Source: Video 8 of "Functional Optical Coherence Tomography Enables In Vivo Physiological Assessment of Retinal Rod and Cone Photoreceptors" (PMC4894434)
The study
The authors image the retina of living, anaesthetised adult northern leopard frogs (Rana pipiens) with a custom spectral-domain OCT and look for small changes in reflected near-infrared light after a visible light stimulus. Pupils are dilated and the frog sits in a holder.

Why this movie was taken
It illustrates the data processing. It is a series of reconstructed OCT B-scans (cross-sections through the depth of the retina) before the software registration step; a companion movie shows images after that step. Single grey panel, no dye or label: brighter means more light reflected back, on a linear scale. Resolution is about 3 µm laterally and in depth. The frames carry no clock, scale bar or layer labels. Frame rate, field size and whether a stimulus was given are not stated for this movie; other recordings in the paper were at 100 or 500 frames per second.

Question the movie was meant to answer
How stable are the position, orientation and brightness pattern of the retinal image from frame to frame in the unregistered series?

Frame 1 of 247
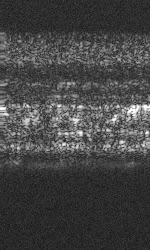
The living frog retina is a stack of neurons in which light crosses the inner layers before reaching rods and cones, whose outer segments hold stacked, photopigment-filled membranes. Absorbed photons trigger phototransduction, closing cation channels and hyperpolarising the cell; photoreceptors then signal through bipolar cells to ganglion cells. The study asks whether this activity slightly alters near-infrared backscatter. Because such changes are small, movement from breathing, blood flow or the eye could mimic them, so this unregistered series tests how still the tissue is.

With no labels, layer assignments come from known retinal order. The vitreous probably lies above the first scattering band, which fits the nerve fibre, ganglion cell and inner plexiform layers. The darker zone beneath is probably the inner nuclear layer, the thin broken line the outer plexiform layer, and the next dim zone the photoreceptor nuclei. The thick, strong band likely spans inner and outer segments and pigment epithelium, with weak choroidal signal behind it before light is lost.

The retina lies nearly flat, its layers continuous. One patch of outer retina scatters especially strongly, perhaps from local structure or coherent interference (speckle), which also makes the grain. One frame cannot reveal motion or a light response.

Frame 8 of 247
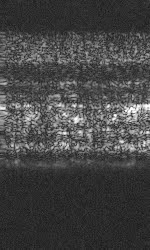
The retina rises slightly toward the vitreous, and the fine interference pattern within it rearranges as it moves. All layers from the vitreous border to the weak choroidal band keep their spacing and nearly flat orientation and shift together by a little over half of the smallest visible step, too little to see easily by eye.

The grain changes in the inner retina as well as the outer. In the photoreceptor band, one mid-depth scatterer becomes more compact and brighter, while a short row of bright spots deeper down weakens. Speckle reshapes when scatterers move by much less than the resolution, so this small bulk shift is the likely cause, with any motion out of the imaged plane adding to it. Breathing, blood flow or vibration could drive the shift. Because the change spans layers and no stimulus is documented, it cannot be assigned to phototransduction.

The strongly scattering outer-retinal patch persists with the same outline, which favours a local structure, although speckle from still tissue would also persist.

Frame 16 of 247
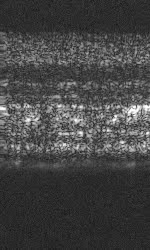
The retina now sinks back away from the vitreous, and its interference pattern changes along with its depth. All layers move together by somewhat less than one visible step while keeping their thickness, spacing and level orientation. Neighbouring frames often repeat the same image, so their likeness says nothing about how smoothly the tissue moves. Across the distinct images the grain still changes progressively, which fits small tissue displacement better than random detector noise.

In the photoreceptor band, the mid-depth scatterer that had brightened now dims, while another spot at similar depth sharpens and the strongly scattering patch gathers into an oblique streak. The inner retinal grain rearranges in step, so whole-tissue movement is the likelier cause. Mixed local gains and losses do not by themselves exclude a photoreceptor response, because light-evoked OCT signals in other retinas are also mixed in sign [PMC9013890].

Many outer-retinal bright spots keep their positions, as does a weak choroidal one. They probably mark lasting structures, perhaps parts of the large frog rods, and could serve as landmarks for registration.

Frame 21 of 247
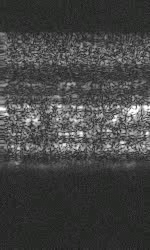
The retina sinks slightly further from the vitreous, and brightness is redistributed among neighbouring scatterers within the photoreceptor band. The vitreous border, plexiform layers and weak choroidal band keep their spacing and level orientation. They shift together by about a third of the smallest visible step, too little to see by eye.

In one mid-depth cluster, a dominant spot gives way to two spots of similar brightness, while a separate spot at about the same depth fades. The cluster stays in place at this resolution, so its scatterers have probably shifted only slightly relative to one another or to the imaged plane, changing how their reflections interfere. The inner retinal grain changes too, so the shared movement is enough to account for this.

The deeper row of spots and the oblique strongly scattering streak largely persist, which supports lasting structure there. No change is confined to the photoreceptors, so there is no sign yet of a light response, though movement inside individual cells remains possible.

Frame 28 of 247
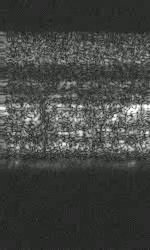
The retina swings back toward the vitreous, and the way its scatterers interfere changes with it. All layers shift together by a little less than one visible step without tilting or changing spacing. This reverses the recent sinking and brings the tissue close to its depth at the start. The inner retinal grain and the photoreceptor pattern now resemble frame 1 more than the intermediate frames did, so one back-and-forth movement appears to have been completed.

The mid-depth photoreceptor cluster stays paired at first, then breaks into weaker, oblique grain. By the end, a choroidal scatterer looks more compact and the inner retinal grain has also rearranged. Change at all these depths fits whole-tissue micromotion better than phototransduction confined to photoreceptors.

A narrow dark column beside the cluster now runs more continuously through the outer retina. Frog retinas generally lack vessels within the neural layers, with vessels lying on the vitreal surface instead, so a surface vessel could cast this shadow. However, the inner layers show no clear matching shadow, and chance speckle remains possible.

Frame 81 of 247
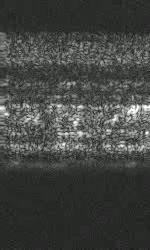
The retina rocks in depth and comes back, completing about two cycles without net drift. Each cycle takes about 27 frames, and the whole stack travels just over the smallest visible step. The layers swing toward the vitreous and then away together, keeping their order, spacing and level orientation. When the tissue returns to the same depth, both the inner retinal and the photoreceptor grain largely return too, so position in the cycle sets most of the interference pattern.

Most images are held for two or three frames, so a cycle spans only about 11 images. At the paper's rates of 100 or 500 images per second that would be about 9 or 45 cycles per second, probably too fast for a frog's heartbeat or breathing. Vibration of the holder or instrument is a good candidate, unless the images were sampled more sparsely.

Late in the cycle, one mid-depth spot in the photoreceptor band becomes compact and bright, and the strongly scattering patch takes on a looped, streaked form. The plexiform grain rearranges as well, so tiny displacements explain this better than phototransduction.

The oblique scatterer, the deeper row and the choroidal band endure, supporting lasting structure. The dark column loses its sharp edges but stays dimmer than the photoreceptors on one side, so some of its contrast is lasting.

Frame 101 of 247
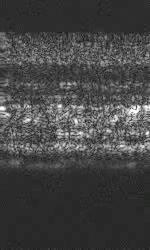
The retina finishes another rocking cycle, but this time the photoreceptors do not come back with the rest of the tissue. The stack rises toward the vitreous and sinks again, with layer spacing and orientation unchanged. As it returns, the inner retina and the presumed outer plexiform layer recover their earlier grain about as well as in previous cycles. Through frame 100 the photoreceptor band broadly follows them. In the next image, at frame 101, its pattern departs from earlier images taken at the same depth.

The departure is a rearrangement of many scatterers. The compact mid-depth spot, which had broken into weaker grains, gathers as an elongated body near its old place. The bright pair in the neighbouring cluster weakens and the deeper row splits into parallel lines. Gains and losses are mixed.

Whole-tissue displacement should affect the inner retina as well, so it does not explain this well. A photoreceptor response to light is possible, since such responses are mainly confined to photoreceptors and mixed in sign in other retinas [PMC9013890], but no stimulus is marked. Local displacement of the outer retina is the alternative, and one image cannot show whether the change lasts.

A slight lift in background also affects the vitreous, so it is not a photoreceptor response.

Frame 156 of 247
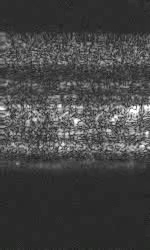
The photoreceptors complete a rapid switch to a new scattering pattern and hold it, while the rest of the retina keeps rocking as before. The change that began at about frame 101 is essentially complete by frame 110, after about four more images, and persists through the cycles that follow. At equal depth, the photoreceptors' likeness to earlier images falls from about 0.7 to 0.4 (correlation) in the middle of the band and from 0.64 to 0.32 in its deeper part. It changes little in the inner retina (0.69 to 0.64) or presumed outer plexiform layer (0.66 to 0.64). The choroid changes only modestly.

The switch spans the imaged width and mixes gains with losses, so mean photoreceptor brightness hardly changes. The mid-depth spot is now a broad wedge that stays bright, the bright pair in the neighbouring cluster is lost, and the deeper row is broken.

Whole-tissue drift or motion out of the imaged plane should also have reset the inner retina, so something in the outer retina itself probably moved or changed. A light response is a strong candidate: fast signals in other retinas are mainly confined to photoreceptors, and frog-type rod outer segments shorten by 100–200 nm after a flash [PMC9013890]. No stimulus is marked, so this stays an inference, and local mechanical displacement of the outer retina remains possible.

The oblique scatterer and the strongly scattering patch survive the switch, so they probably mark lasting structures.

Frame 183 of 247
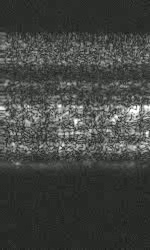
The photoreceptors keep their new scattering pattern through another full rocking cycle. The stack rises toward the vitreous by about one visible step and returns, with layer spacing, thickness and level orientation unchanged. In the photoreceptor band, the mid-depth spot becomes a denser, rounder body while the faint curved scatterer beside the oblique one breaks up. The spot then narrows and the curve reappears as the tissue sinks again. The inner retina follows the same cycle, so these changes come from small, reversible tissue displacement.

The underlying photoreceptor pattern matches well between the start and end of the cycle but has not gone back to the pattern seen before the switch. The new arrangement therefore behaves as a maintained state. A light-driven change in the outer segments could persist in this way, although a small lasting displacement of the outer retina would look the same.

Some photoreceptor scattering still evolves. Where the bright pair was lost, a broader, compact body has brightened by the end, and the deeper row is now a thinner, more continuous line. The strongly scattering patch, oblique scatterer and choroidal point persist as landmarks.

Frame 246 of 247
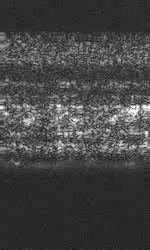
The retina completes just over two more rocking cycles, and the photoreceptors still hold the pattern they adopted soon after frame 100. The stack swings nearer the vitreous by just over the smallest visible step around frames 198 and 228 and settles back each time without tilting. In these shallow phases the strongly scattering patch flattens along the photoreceptor band's inner edge and the oblique scatterer becomes compact. The hooked patch and oblique form return in the deep phases. Inner retinal grain changes and recovers too, so this part is whole-tissue motion.

The switch itself does not reverse. At equal depth, the photoreceptors resemble images from before it no better at the end than just after it. Slow change continues within the new state, most clearly in the deeper photoreceptor band. A broad body at the site of the lost pair is brighter in each successive deep phase, while the mid-depth spot flattens. Slow tissue drift or continued change in the cells could cause this.

Across the series, position and orientation are nearly stable, but local brightness is not. Rocking alters the grain in all neural layers and returns it each cycle, whereas the lasting switch is concentrated in the photoreceptors. Registration would help to separate the two.

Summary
The frog retina is a layered stack in which rods and cones turn absorbed photons into hyperpolarisation and signal inward. OCT detects near-infrared light scattered by these layers, so tiny displacements or structural changes alter brightness through interference. Two processes run through this series.

First, the whole retina rocks in depth about every 27 frames, roughly nine times, travelling just over the smallest visible step. The layers move together and stay level, and the grain in all neural layers changes and returns with each cycle.

Second, the photoreceptors switch pattern once. The change starts at about frame 98–101, is essentially complete by frame 110, and does not reverse by the end. At equal depth, likeness to earlier images falls from 0.73 to 0.41 in the middle of the photoreceptor band and from 0.64 to 0.32 in its deeper part. The inner retina (0.69 to 0.64) and presumed outer plexiform layer (0.66 to 0.64) hardly change. Gains and losses are mixed, so mean photoreceptor brightness shifts by only about 1%. Slower change continues on top, most clearly deep in the photoreceptor band.

The switch resembles the layer and mixed signs of known fast light responses [PMC9013890], but no stimulus is marked here.

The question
The movie answers the question well in relative terms. Position is nearly stable: the retina rocks by just over one visible step with little net drift. Orientation is stable, since the two sides move together to within about a quarter of that step. No sideways shift larger than about a third of a step was found. Brightness is least stable. The rocking rearranges grain in all neural layers reversibly, while the photoreceptors change once and lastingly near frame 100.

In the registered companion movie the rocking shrinks to about a quarter of its range or less, but the photoreceptor switch remains just as strong. Bulk motion in depth therefore explains the rocking but not the switch. About 100 distinct images are spread over the 247 frames, and compression alters the faint background. Without a scale or stated frame rate, distances and speeds cannot be given in physical units, and movement out of the imaged plane is poorly constrained.

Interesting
1. The photoreceptors change together, within about five distinct images, while the inner retina carries on. A light response is the strongest candidate: the paper's stimulus-response movies show two quiet maps followed by mixed gains and losses concentrated in the photoreceptors, and rod outer segments of another frog, *Xenopus*, shorten by 100–200 nm after a flash [PMC9013890]. Local displacement of the outer retina is the alternative. I am confident of the change and its depth, but unsure of its cause. Repeat the recording with a marked flash and with no flash, and use phase-sensitive OCT to measure outer-segment length.

2. The retina rocks regularly. A cycle spans about 11 distinct images, so at 100 images per second the rhythm would be near 9 per second, and at 500 near 45. Both are probably too fast for a frog's heart or breathing, so vibration is likely unless images were skipped or a rhythm was aliased. I am sure of the rhythm, unsure of its cause. Record ECG and breathing with OCT, and image a static phantom.

3. The strongly scattering patch and oblique scatterer survive both the rocking and the switch. They may be lasting photoreceptor structures, perhaps parts of large rods. My confidence is moderate for structure and low for identity. Average several angles or wavelengths to suppress speckle, then match the site to histology.

